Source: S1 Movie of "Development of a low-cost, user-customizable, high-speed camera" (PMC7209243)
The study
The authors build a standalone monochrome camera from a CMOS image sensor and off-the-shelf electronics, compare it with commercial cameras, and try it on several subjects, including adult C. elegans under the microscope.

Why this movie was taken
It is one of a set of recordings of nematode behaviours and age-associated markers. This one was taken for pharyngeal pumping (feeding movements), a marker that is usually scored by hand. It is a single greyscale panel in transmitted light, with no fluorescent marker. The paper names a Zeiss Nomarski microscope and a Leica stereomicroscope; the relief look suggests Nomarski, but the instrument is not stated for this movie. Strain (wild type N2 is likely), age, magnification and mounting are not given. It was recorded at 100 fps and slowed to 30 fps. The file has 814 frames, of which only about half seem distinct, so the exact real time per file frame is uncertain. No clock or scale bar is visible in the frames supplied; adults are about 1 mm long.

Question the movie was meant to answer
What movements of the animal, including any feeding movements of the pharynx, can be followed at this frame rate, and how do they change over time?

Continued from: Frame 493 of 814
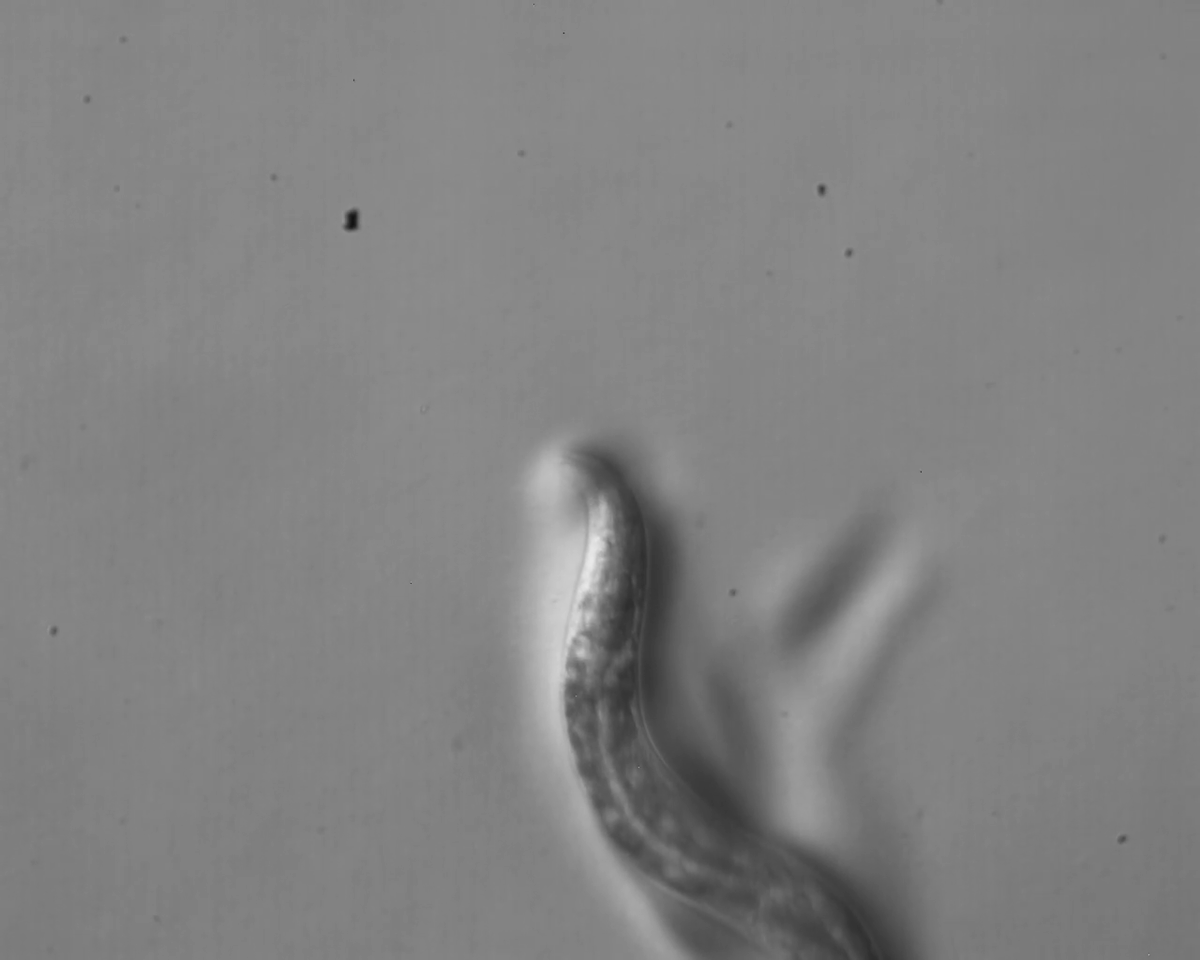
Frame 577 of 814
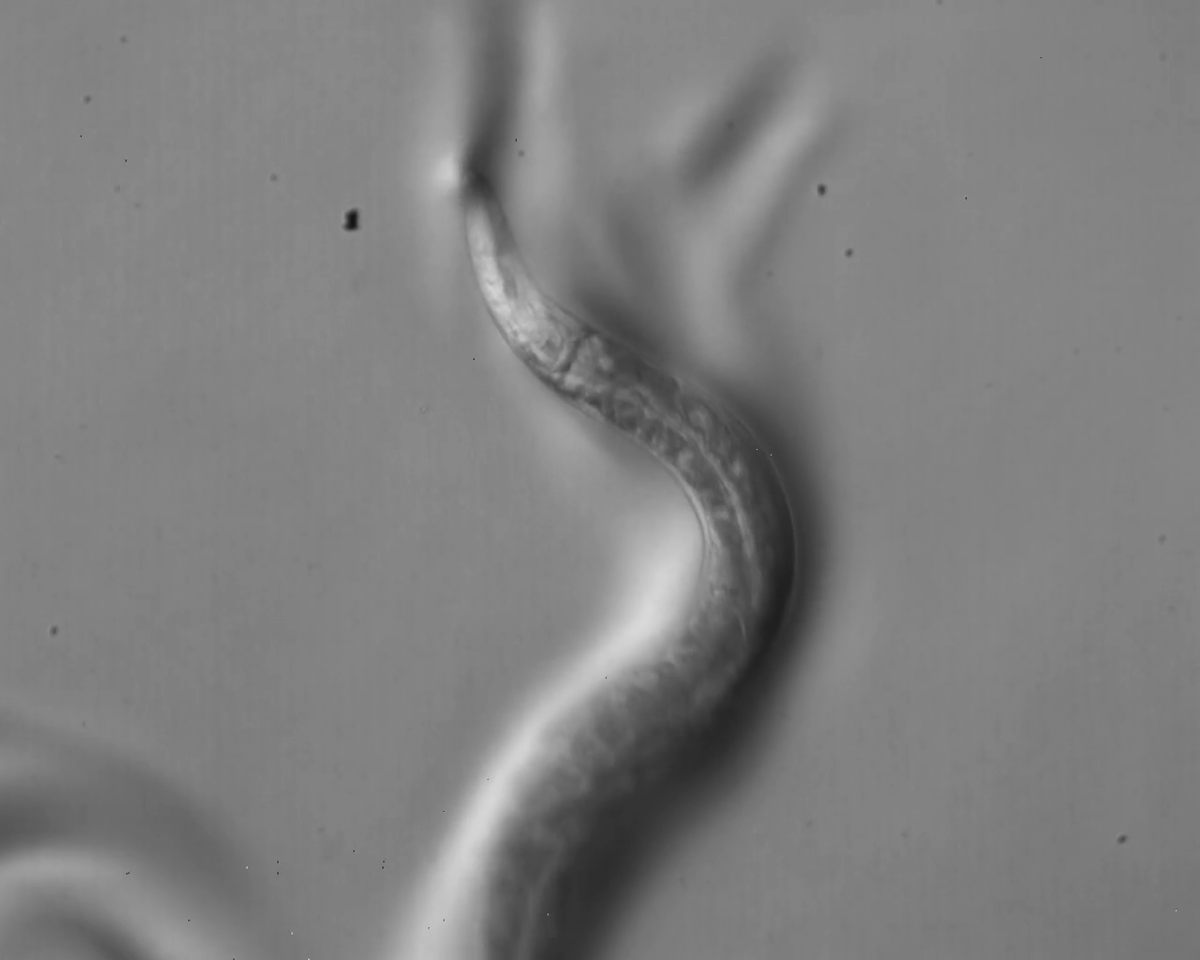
The worm reverses, and the pharynx keeps pumping. It first opens the nose hook, then swings its head quickly toward the neck's concave side as it backs up. Against the still furrows beside it, the pharynx–intestine junction retreats by about two and a half body widths, fastest early and mid-interval and then slower, and slides back through the neck bend, which moves much less. Body-wall contraction is therefore probably travelling headward; in other work, A-type motor neurons generate this rhythm under control of AVA interneurons (PMC5780044). No trigger is visible. The later large shift of the whole scene is stage movement.

As the tapered nose withdraws, a blurred band lengthens ahead of it, probably the furrow it had just pressed into the surface. The other blurred bands look the same, which supports reading them as old tracks.

Two clear grinder strokes fall in the first half of the retreat, about 20 file frames apart, so backing up did not interrupt the rhythm there. The bulb then blurs as the stage moves, and strokes cannot be followed until the junction ends as a crisp line behind it.

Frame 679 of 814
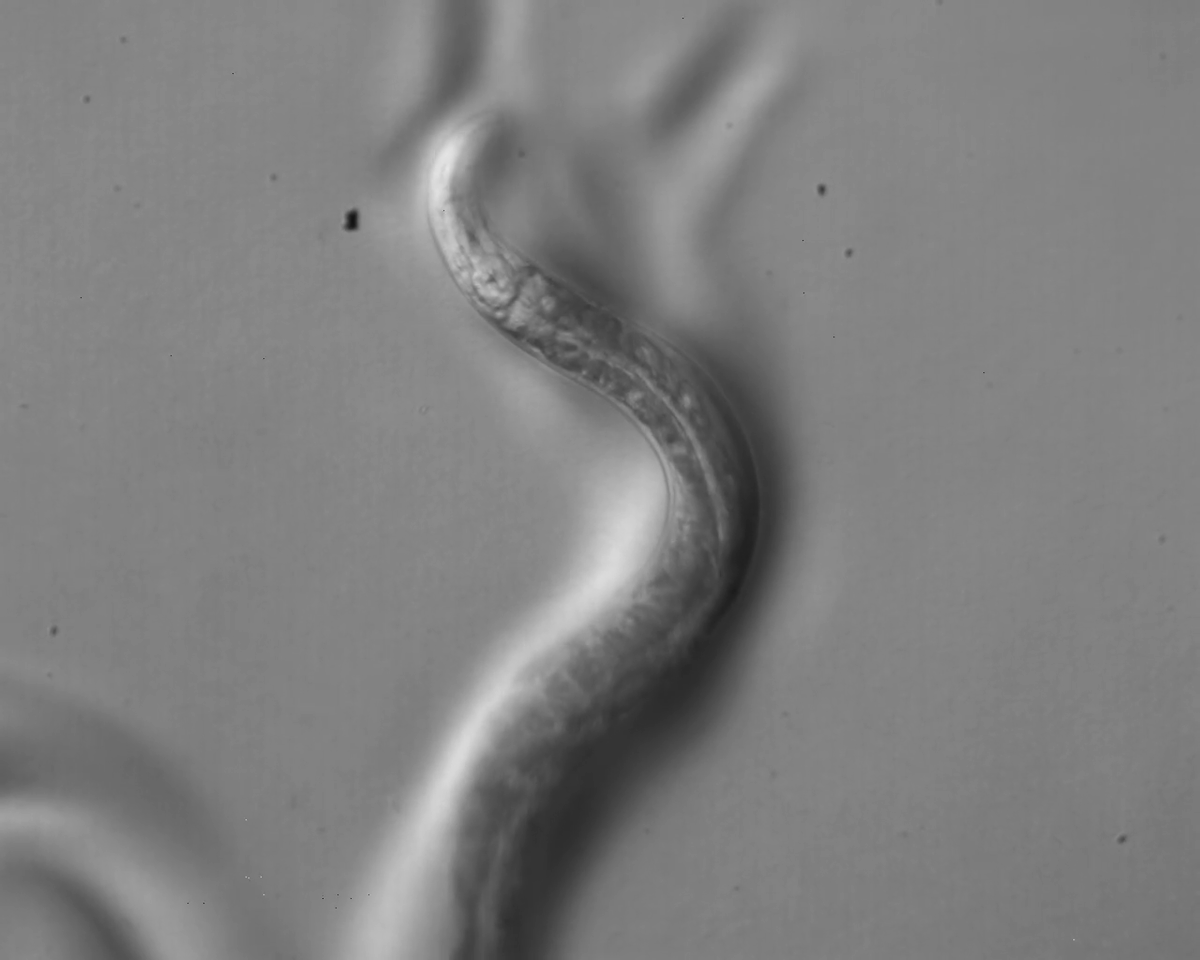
The worm ends its reversal, sweeps its head to both sides and crawls forward again, pumping throughout. The pharynx–intestine junction slips back slightly more at first, then stalls. In the last third it advances by about half a body width against the fixed tracks. Both body bends barely move relative to those tracks, so the trunk is sliding along its own path and body-wall contraction is probably travelling tailward again.

During the stall, the nose hooks quickly toward the concave side of the neck bend, stays there briefly, then swings back across and curls the other way as crawling restarts. Head muscles on opposite sides probably shorten in turn, and the final curl may begin the next forward wave. A blurred mark remains where the nose had hooked, supporting the view that these shapes are furrows in the surface.

The grinder opens and shifts forward in the same rhythm as before, about every 20 file frames: three strokes early on, then, after a stretch too blurred to score, two more as the bulb sharpens. Pumping therefore does not wait for locomotion to restart.

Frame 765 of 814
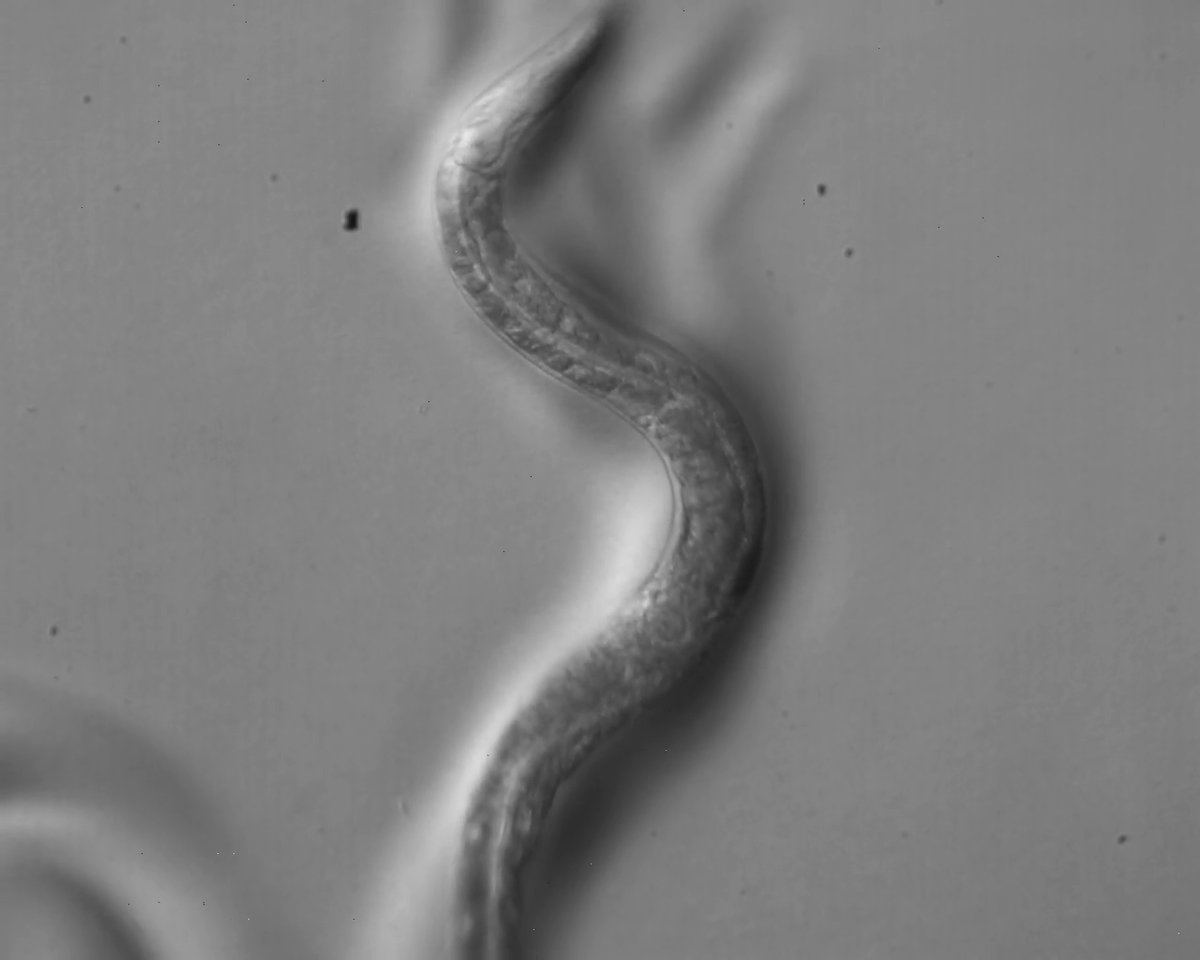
The worm is crawling steadily forward, and the head curl from the last note becomes a body bend. Against the fixed tracks, the pharynx–intestine junction advances by roughly one and a half to two body widths at a fairly even pace. The neck bend stays nearly in place while the trunk slides through it.

The head first curls further, and the nose tip stalls while the bulb keeps advancing. The curl then opens and the nose reaches ahead, leaving the anterior bend around the junction and front intestine. This supports the idea that the curl began the next forward wave: muscle shortening on its inner side is probably passing tailward as the head muscles switch sides. In other work, B-type motor neurons, driven partly by sensed bending of the segment ahead, propagate such waves.

Pumping continues while the body travels at its fastest forward pace. Four more grinder openings follow one another about 16–20 file frames apart, first as a dark spot and then, as the bulb turns, as a bar that jumps toward the head and back. The gut lumen behind shows no peristalsis.

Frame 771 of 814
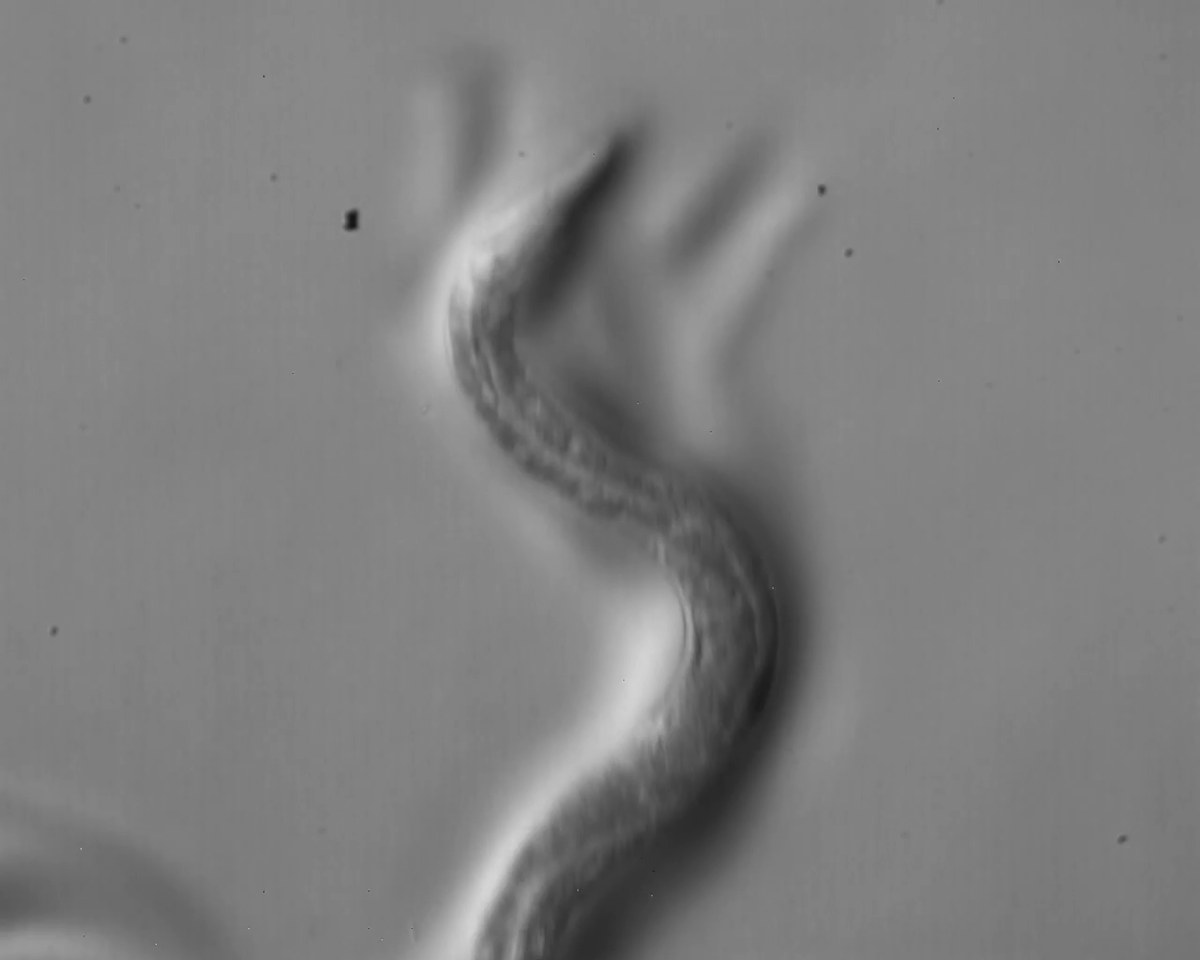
The worm holds its posture while the stage carries it, so little of the displacement is muscle work. The anterior bend around the front intestine, the neck bend behind it and the straight reach of the nose all keep their shape. The old tracks shift almost equally, most rapidly partway through and then more slowly. The nose and the pharynx–intestine region may gain a small fraction of a body width on those tracks. That would fit forward crawling continuing at its recent pace, but it is near the limit of what can be judged with soft edges.

Body-wall muscle therefore shows no measurable new bending, as expected if this span lasts only about 0.03–0.06 s, far shorter than an undulation.

The line behind the terminal bulb and the fine texture of the trunk smear, then stay soft after the fastest movement, so focus has probably shifted too. The visible gut lumen keeps its course, and no grinder stroke can be scored.

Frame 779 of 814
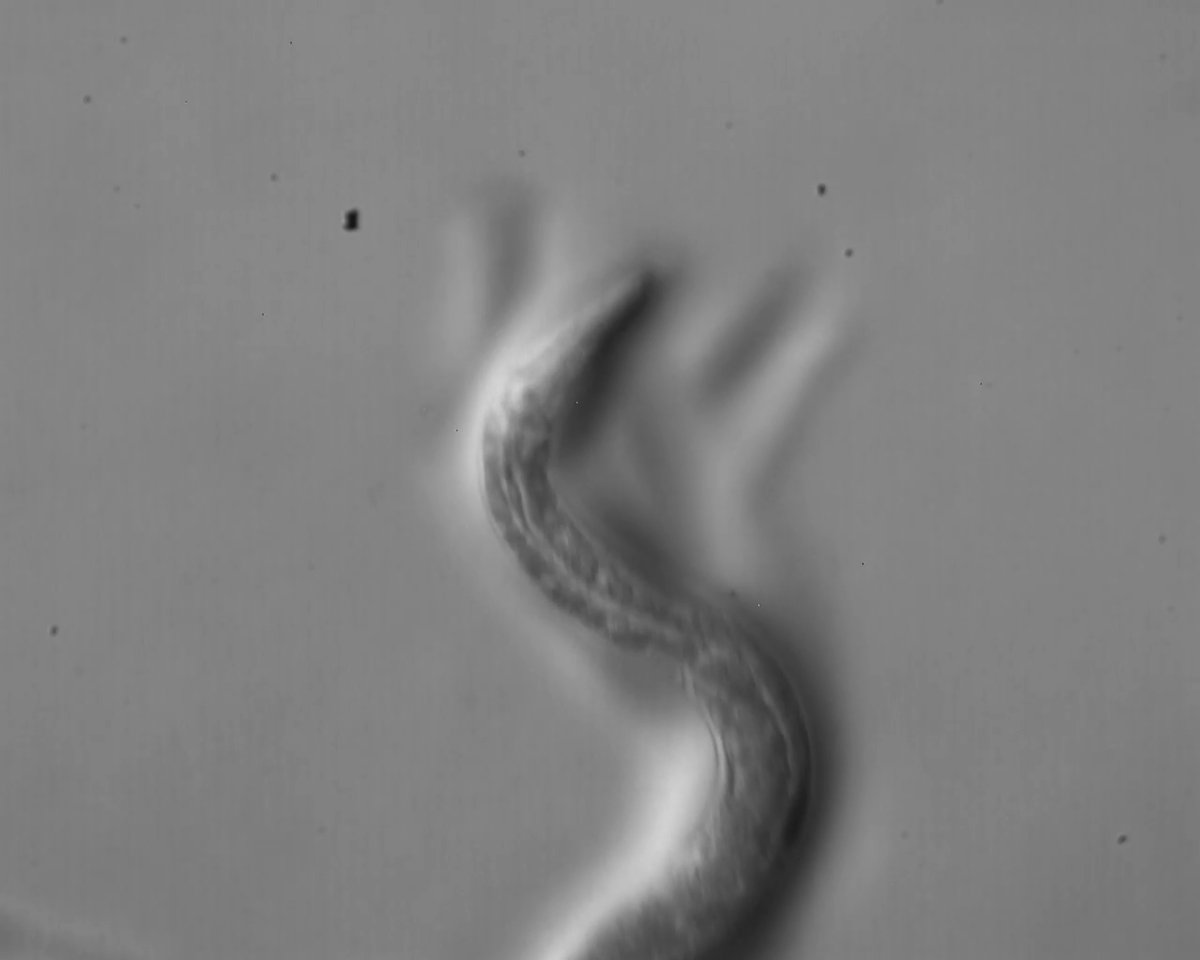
The worm holds its crawling posture and creeps forward very slowly. The anterior bend, the neck bend behind it and the straight nose keep their curvature. All of them shift together with the old tracks, quickly at first and then somewhat more slowly, as the stage keeps re-centring the animal. Within these steady outlines the junction and the intestine slide well under a tenth of a body width along the path, each following the local direction of the body. Body-wall muscles are therefore probably still passing the bends tailward, though too little to see as a change of shape over about 0.04–0.08 s.

As focus improves, the paired pale lines of the presumed gut lumen become crisp again between the granular intestinal cells, and their spacing holds with no sign of peristalsis. Their earlier softening was thus optical rather than a gut movement. The pharynx ahead remains bright and poorly resolved, with no distinct grinder stroke, but this span is less than half of one stroke at the rhythm seen before.

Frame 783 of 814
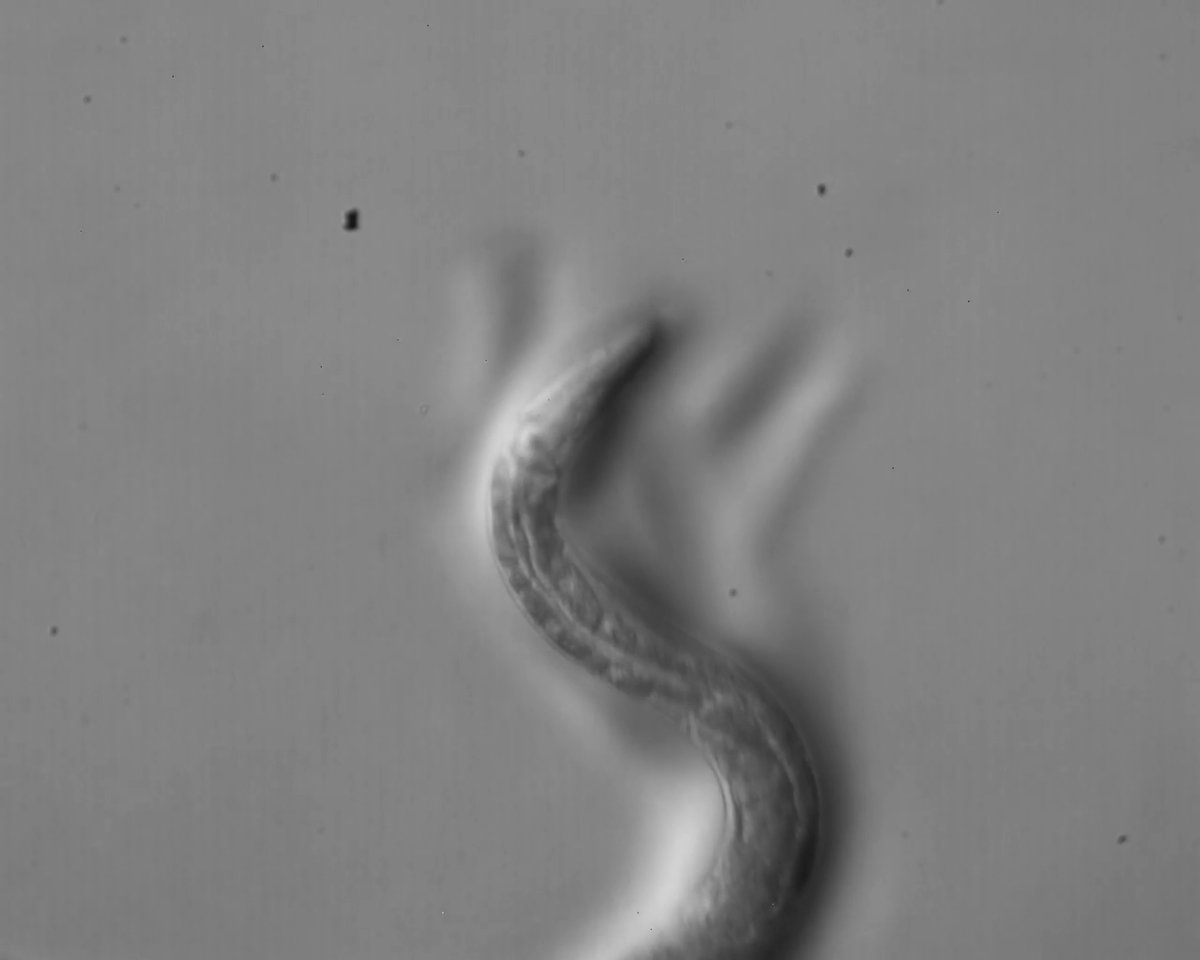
The worm holds its crawling posture while continuing to slip forward by a few hundredths of a body width. The straight nose, the anterior bend and the neck bend behind it move almost as far as the old tracks, quickly at first and then more slowly, so the stage is still carrying the animal. Body-wall muscles probably keep the tension that sets these bends while the trunk slides slightly through them; in about 0.02–0.04 s little more could be expected.

The head comes into better focus. A small rounded structure and a line across the body now stand out where the bright pharyngeal region meets the granular intestine, probably the rear of the terminal bulb and the pharynx–intestine junction. A dark spot, probably the grinder, strengthens in the bulb, but the tissue around it sharpens at the same time, so this alone is not evidence of a stroke. The gut lumen keeps its course and width, and so short a span covers only a small part of one pump.

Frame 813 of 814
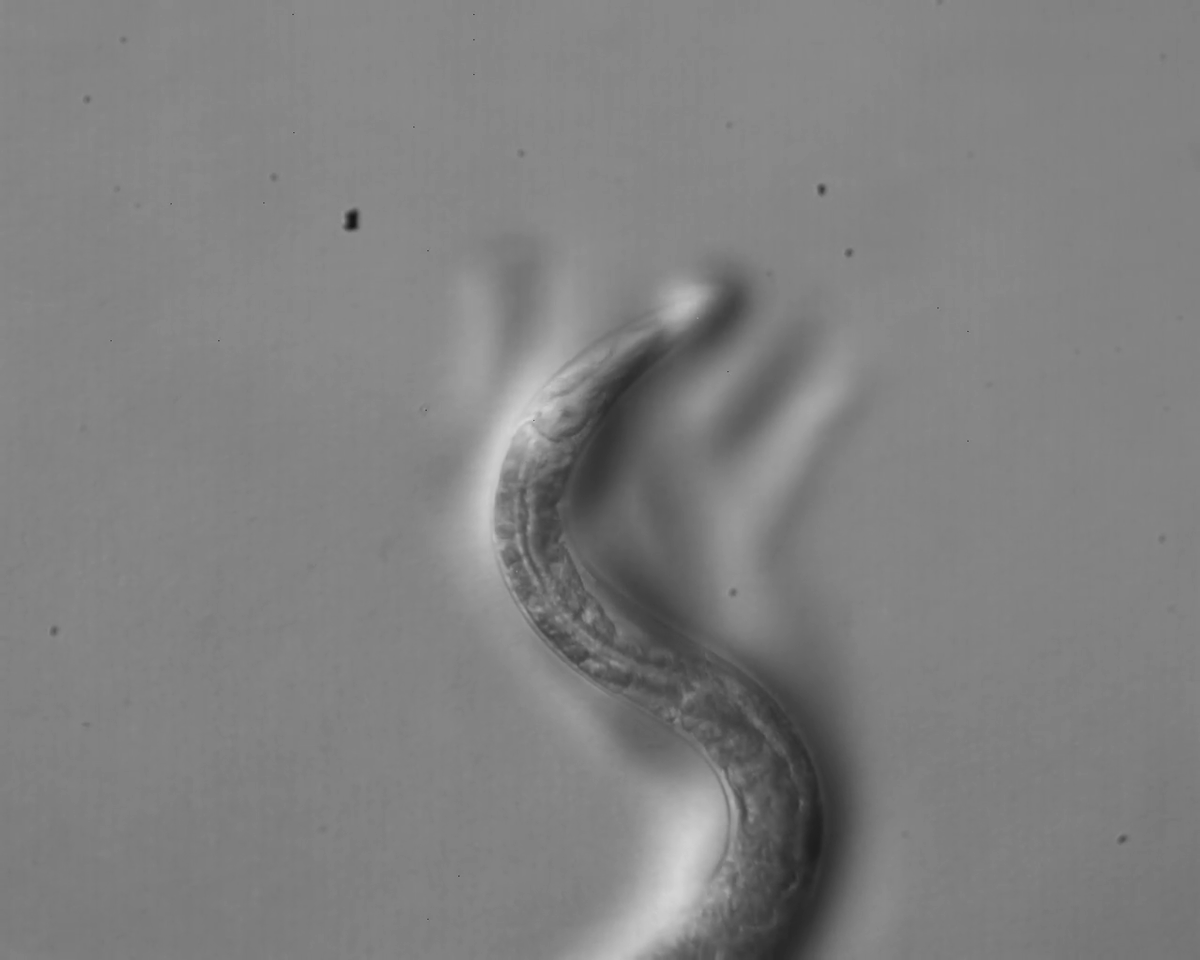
The worm is creeping forward again with the stage still, reaching ahead with its nose and still pumping. The old tracks now stay fixed, so the motion is its own: the pharynx–intestine junction gains nearly half a body width while both bends hold nearly in place. Body-wall contraction is probably still passing tailward.

The nose advances more than the bulb and turns slightly toward the concave side of the anterior bend. Its tip grows bright and blurred, most clearly in the second half, so head muscles are probably also tilting it out of focus, which makes the extra reach uncertain.

The curved rear edge of the terminal bulb sharpens around the grinder's central spot. The spot is wide and dark at first, thins to a small star, widens again and then shrinks by the end. These are two openings about 20 file frames apart, so pumping probably keeps its earlier rate, although the bulb is tilted and the second opening is less distinct than those seen earlier.

